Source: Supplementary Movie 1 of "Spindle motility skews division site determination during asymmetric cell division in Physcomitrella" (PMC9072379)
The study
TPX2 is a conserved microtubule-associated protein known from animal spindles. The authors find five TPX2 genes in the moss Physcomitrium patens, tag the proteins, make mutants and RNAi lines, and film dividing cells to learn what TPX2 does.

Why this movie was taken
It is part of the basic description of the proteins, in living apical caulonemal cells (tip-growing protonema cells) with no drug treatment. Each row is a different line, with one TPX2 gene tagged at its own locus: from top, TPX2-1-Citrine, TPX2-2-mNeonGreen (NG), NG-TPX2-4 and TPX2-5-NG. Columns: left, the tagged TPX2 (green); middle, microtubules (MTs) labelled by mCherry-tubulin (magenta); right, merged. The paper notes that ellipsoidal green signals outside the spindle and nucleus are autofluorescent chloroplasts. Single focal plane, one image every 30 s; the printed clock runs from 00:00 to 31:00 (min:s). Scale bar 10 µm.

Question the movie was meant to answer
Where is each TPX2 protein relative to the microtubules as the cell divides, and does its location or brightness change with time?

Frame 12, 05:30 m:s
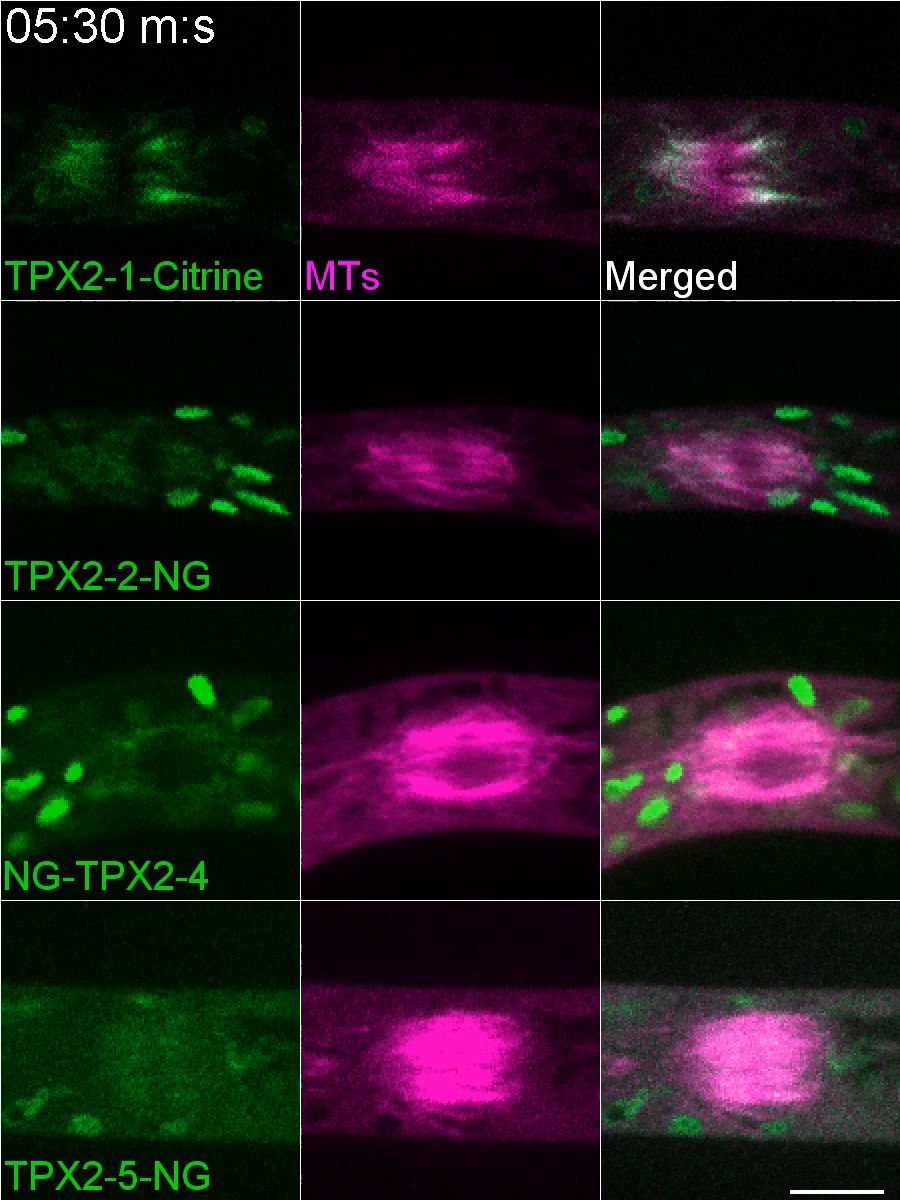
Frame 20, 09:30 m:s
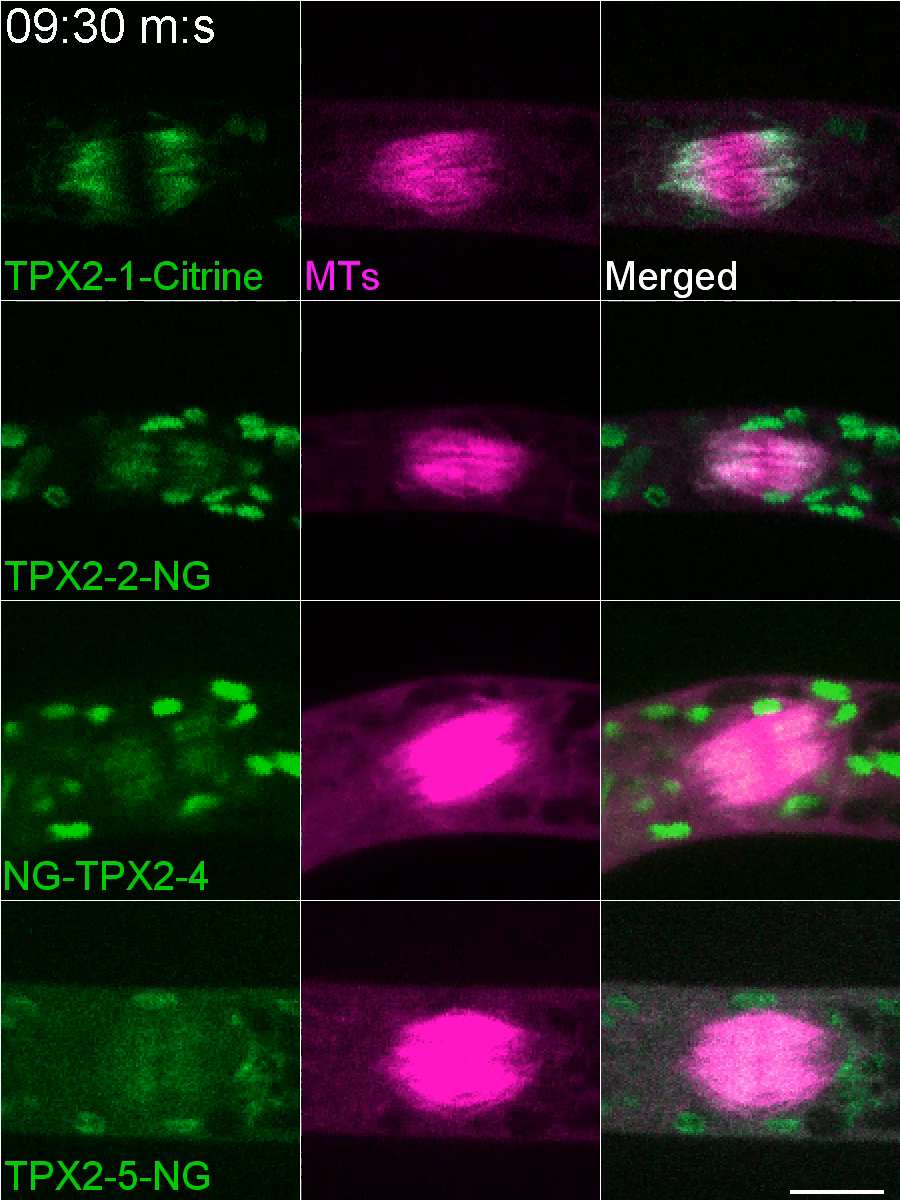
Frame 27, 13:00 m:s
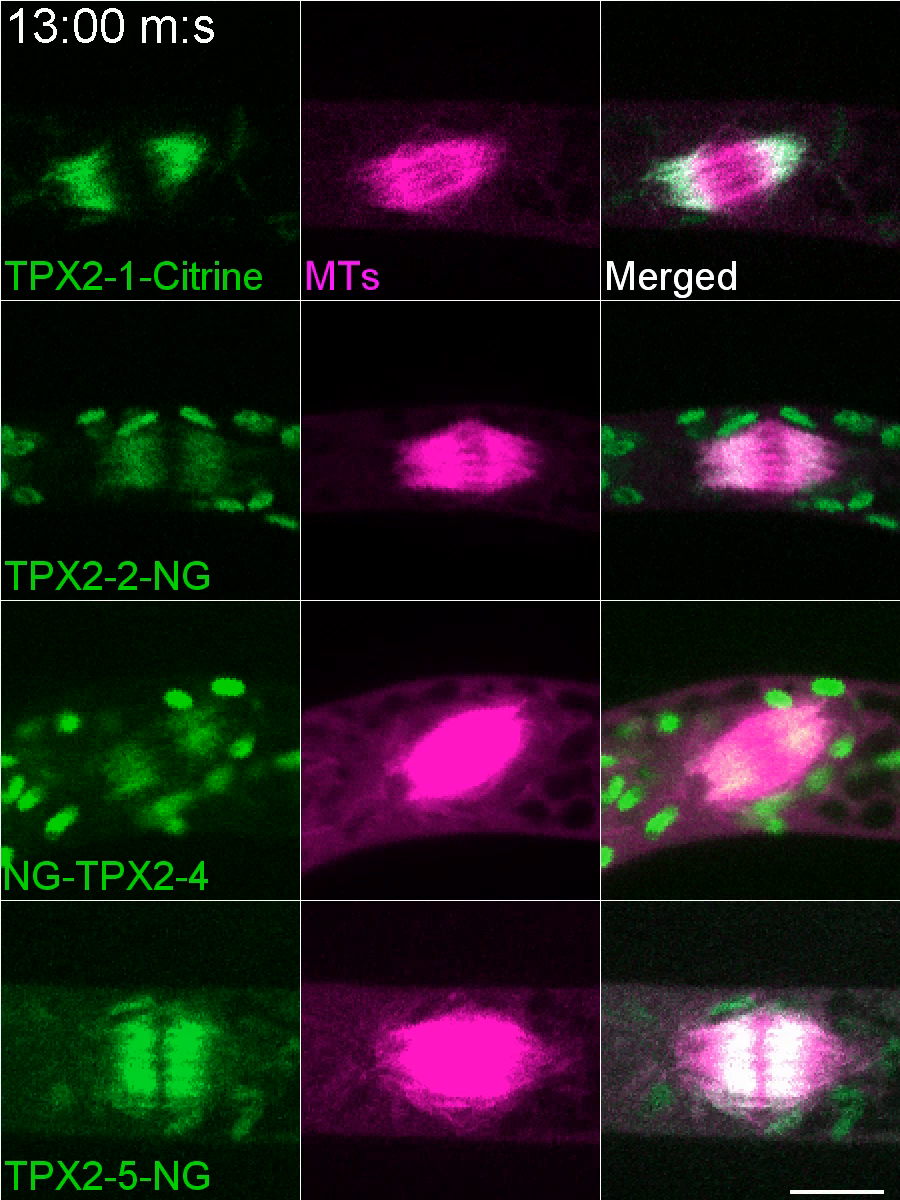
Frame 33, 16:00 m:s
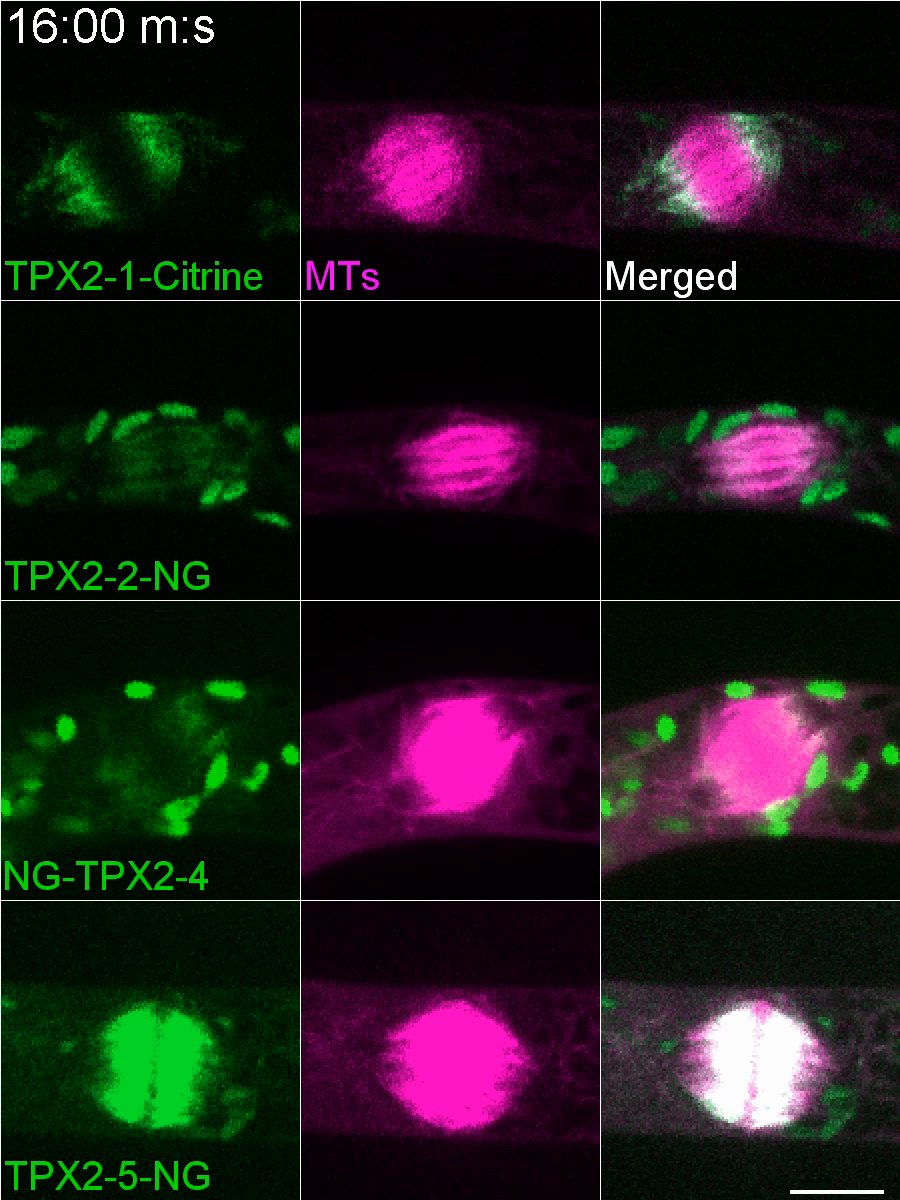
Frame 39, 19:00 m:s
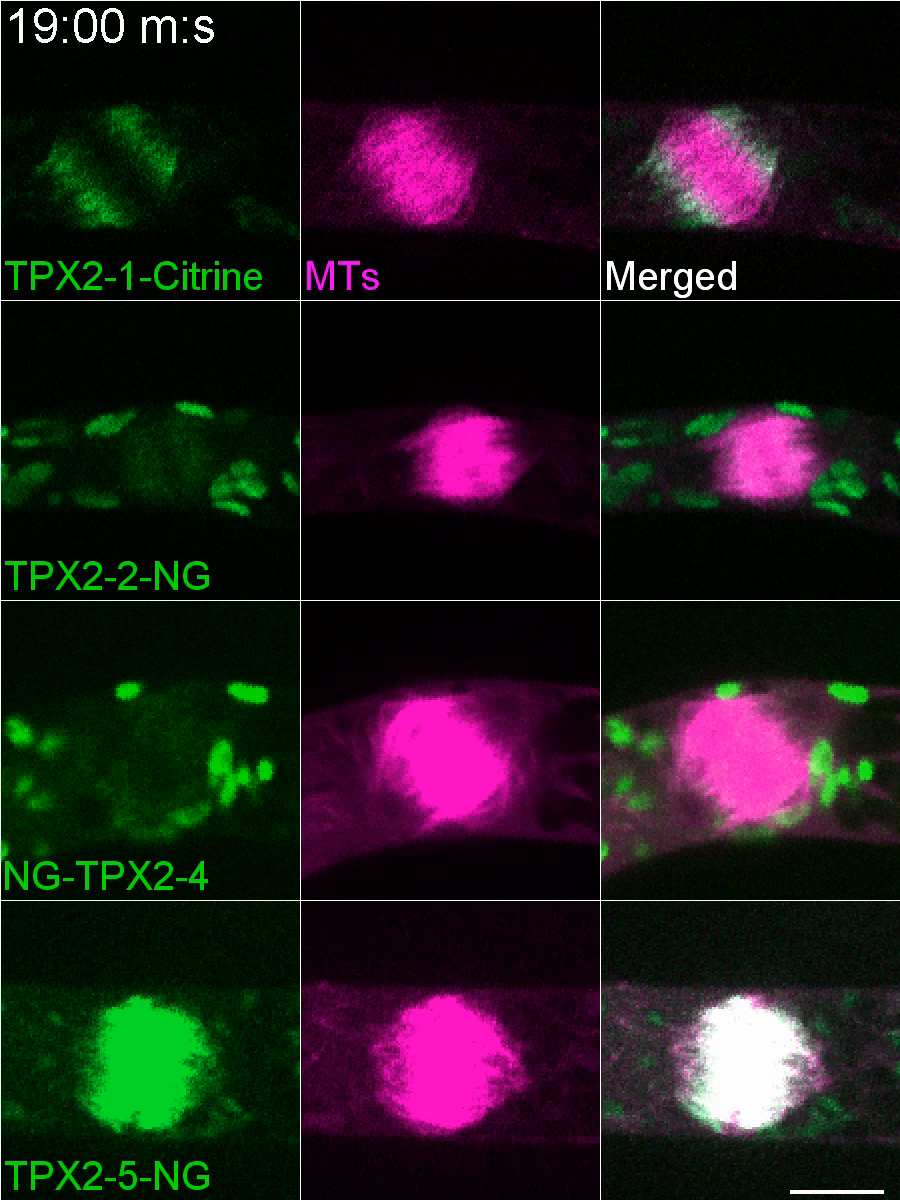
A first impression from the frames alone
TPX2-5 switches abruptly onto microtubules that were already dense. Seen: TPX2-5 is almost diffuse through metaphase, then forms two strong blocks between about 10:30 and 12:30 as the spindle tapers and lengthens. Tubulin was already saturated there, and earlier notes measured a fall in cytoplasmic TPX2-5. Inference: its microtubule affinity or access changes at anaphase onset, for example by Cdk-site dephosphorylation or by appearance of a new class of interzonal microtubule. TPX2-1, TPX2-2 and TPX2-4 bind well before this and only strengthen, so the switch looks specific to this paralogue. Saturated tubulin could hide a local gain in polymer.

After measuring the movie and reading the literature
Moss TPX2-5 loads onto spindle at anaphase
In the one moss cell filmed, the protein TPX2-5 is faint on the spindle until about when the spindle lengthens, then more than doubles within two and a half minutes, starting near the equator, while nearby cytoplasm dims; the paper already reports the rise, but not the dimming.

What cannot be tested comes first: this is one TPX2-5 cell, clipped in both channels, in one focal plane, without a chromosome marker. Anaphase is read from spindle shape, and no molecular cause is tested.

The observation holds in 1 of 1 TPX2-5 cell, with small corrections. Through metaphase TPX2-5 is faint on the spindle, not absent: two weak halves with a gap are visible from about frame 16. The signal is steady at 56.9 ± 2.7 over frames 13-22, departs at frame 23 and doubles by about frame 26, as the spindle tapers and lengthens. 'Abrupt' means two to two and a half minutes, then slower loading.

Loading is regional. In pixels of equal, unsaturated tubulin brightness, TPX2-5 beside the equator goes from 51 to 102 over frames 22-27, while poleward pixels go from 44 to 56 and catch up ten or more frames later. Blur from bright cores could exaggerate this. A simple spindle-wide affinity switch does not predict it; local regulation or a microtubule subset fits better. Hidden polymer gain is unlikely to be enough: less saturated cells gain 10-20% tubulin, and Fig. 2e shows similar tubulin with far brighter TPX2-5.

Recruitment or new protein? Left cytoplasm falls from 32.5 to 21.5 with flat tubulin there, and cytoplasm does not dim in the other three cells. A rough budget fits a pool of 71-96 µm of cytoplasm. Against this, a wider mask shows cytoplasmic tubulin falling too, 46 to 34; in-plane TPX2-5 is not conserved and keeps rising after the cytoplasm stops falling; and no depletion gradient is seen. Recruitment is my preferred main contributor, with synthesis not excluded.

The paralogue contrast is seen in 3 of 3 other cells, one per gene, on an author-aligned clock: they bind earlier, rise 1.4-1.7-fold, peak near frames 27-29 and fade.

The main point is already published. The paper says TPX2-5, unlike other TPX2s, is weak in the spindle and 'strongly upregulated in anaphase', shows it in Fig. 2e and repeats it to reviewers. Left over are the cytoplasmic dimming, kinetics and equator-first order, from one cell. Timed loading at anaphase is a known kind of event: PRC1 in human cells is dephosphorylated and concentrates at the midzone as Cdk1 falls. Cdk-site control of TPX2-5 is only an analogy. Unclipped whole-cell volumes with a chromosome marker, and photoconversion of the cytoplasmic pool before anaphase, would decide.

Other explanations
(a) Raised synthesis or stability (literal 'upregulated'): about 15% as main cause, about 40% as a contributor. For: non-conserved in-plane total, continued rise after frame 39 [5], loose budget [32]. Against: cytoplasm dims as the spindle fills. (b) More polymer hidden by tubulin saturation: about 10% as main cause. For: core 80-90% saturated [11]; bright telophase interzone in Fig. 7a [27]. Against: less saturated rows 1-2 gain only about 1.1-1.2x tubulin over frames 22-27, against 2.3x TPX2-5 [11, 5]; matched-tubulin pixels [17, 33]; Fig. 2e [14]. Caveat: those pixels are blurred rims beside bright cores, so side-versus-pole is supportive, not proof. (c) New equator-proximal microtubule class or local regulation rather than a spindle-wide affinity change: about 40%, compatible with recruitment, untested. (d) Cdk-site dephosphorylation of TPX2-5: analogy only (PRC1), about 25%; untested. (e) Sites freed by TPX2-1, -2, -4: unlikely to start it, since they still rise until frames 27-29 (different cells, author-aligned clock). (f) Bleaching, focus or bleed-through as cause of the spindle rise: under 5%; tubulin was already bright for more than 10 frames at low green. For the cytoplasmic fall alone, a changing optical plane (or vacuole) may contribute, about 25%, because whole-field tubulin also falls [33]; chloroplast green shows no clear bleaching trend but is noisy (45-72) [33].

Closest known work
Nearest: PMC9072379 (source; passages and figures opened): same protein and rise, called upregulation; what is left is the cytoplasmic fall, the kinetics and the equator-first order. PMC8500333 (passages opened [35]): human PRC1, endogenous tag, dephosphorylated and concentrated at the midzone at anaphase as Cdk1 falls, with stronger binding; same kind of timed loading, but another protein, on antiparallel overlap, where TPX2-5 is reported absent. PMC13606213 (passages opened [24]): Arabidopsis TPXLs on spindle and phragmoplast by transient expression; no anaphase switch in passages read. PMC12708537 (passages opened [28]): moss SpinMi on spindle midzone, relocates to phragmoplast midzone; no diffuse-to-bound switch. PMC7139753 (searched [23]): phylogeny only in what was returned. PMC11074315 (abstract only [8]): α-Aurora shapes MAP65-3 association at the phragmoplast midzone.

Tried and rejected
Polymer gain alone: disfavoured (rows 1-2, matched pixels, Fig. 2e). Bleaching/focus drift: rejected for the spindle rise, but not fully for the cytoplasmic fall: left-box tubulin is flat [5, 17], whole-field tubulin falls 46 to 34 [33]. Scale-bar detection in a check failed (caught a white line), so its µm values are discarded; the bar is 94 px = 10 µm [32]. The other-row cytoplasm control [33] was run on request: no fall in 3 of 3, though those signals are low and include autofluorescence. Movies 7 and 3: viewed only [25, 26]; 2- and 5-min sampling, no TPX2-5 tag.

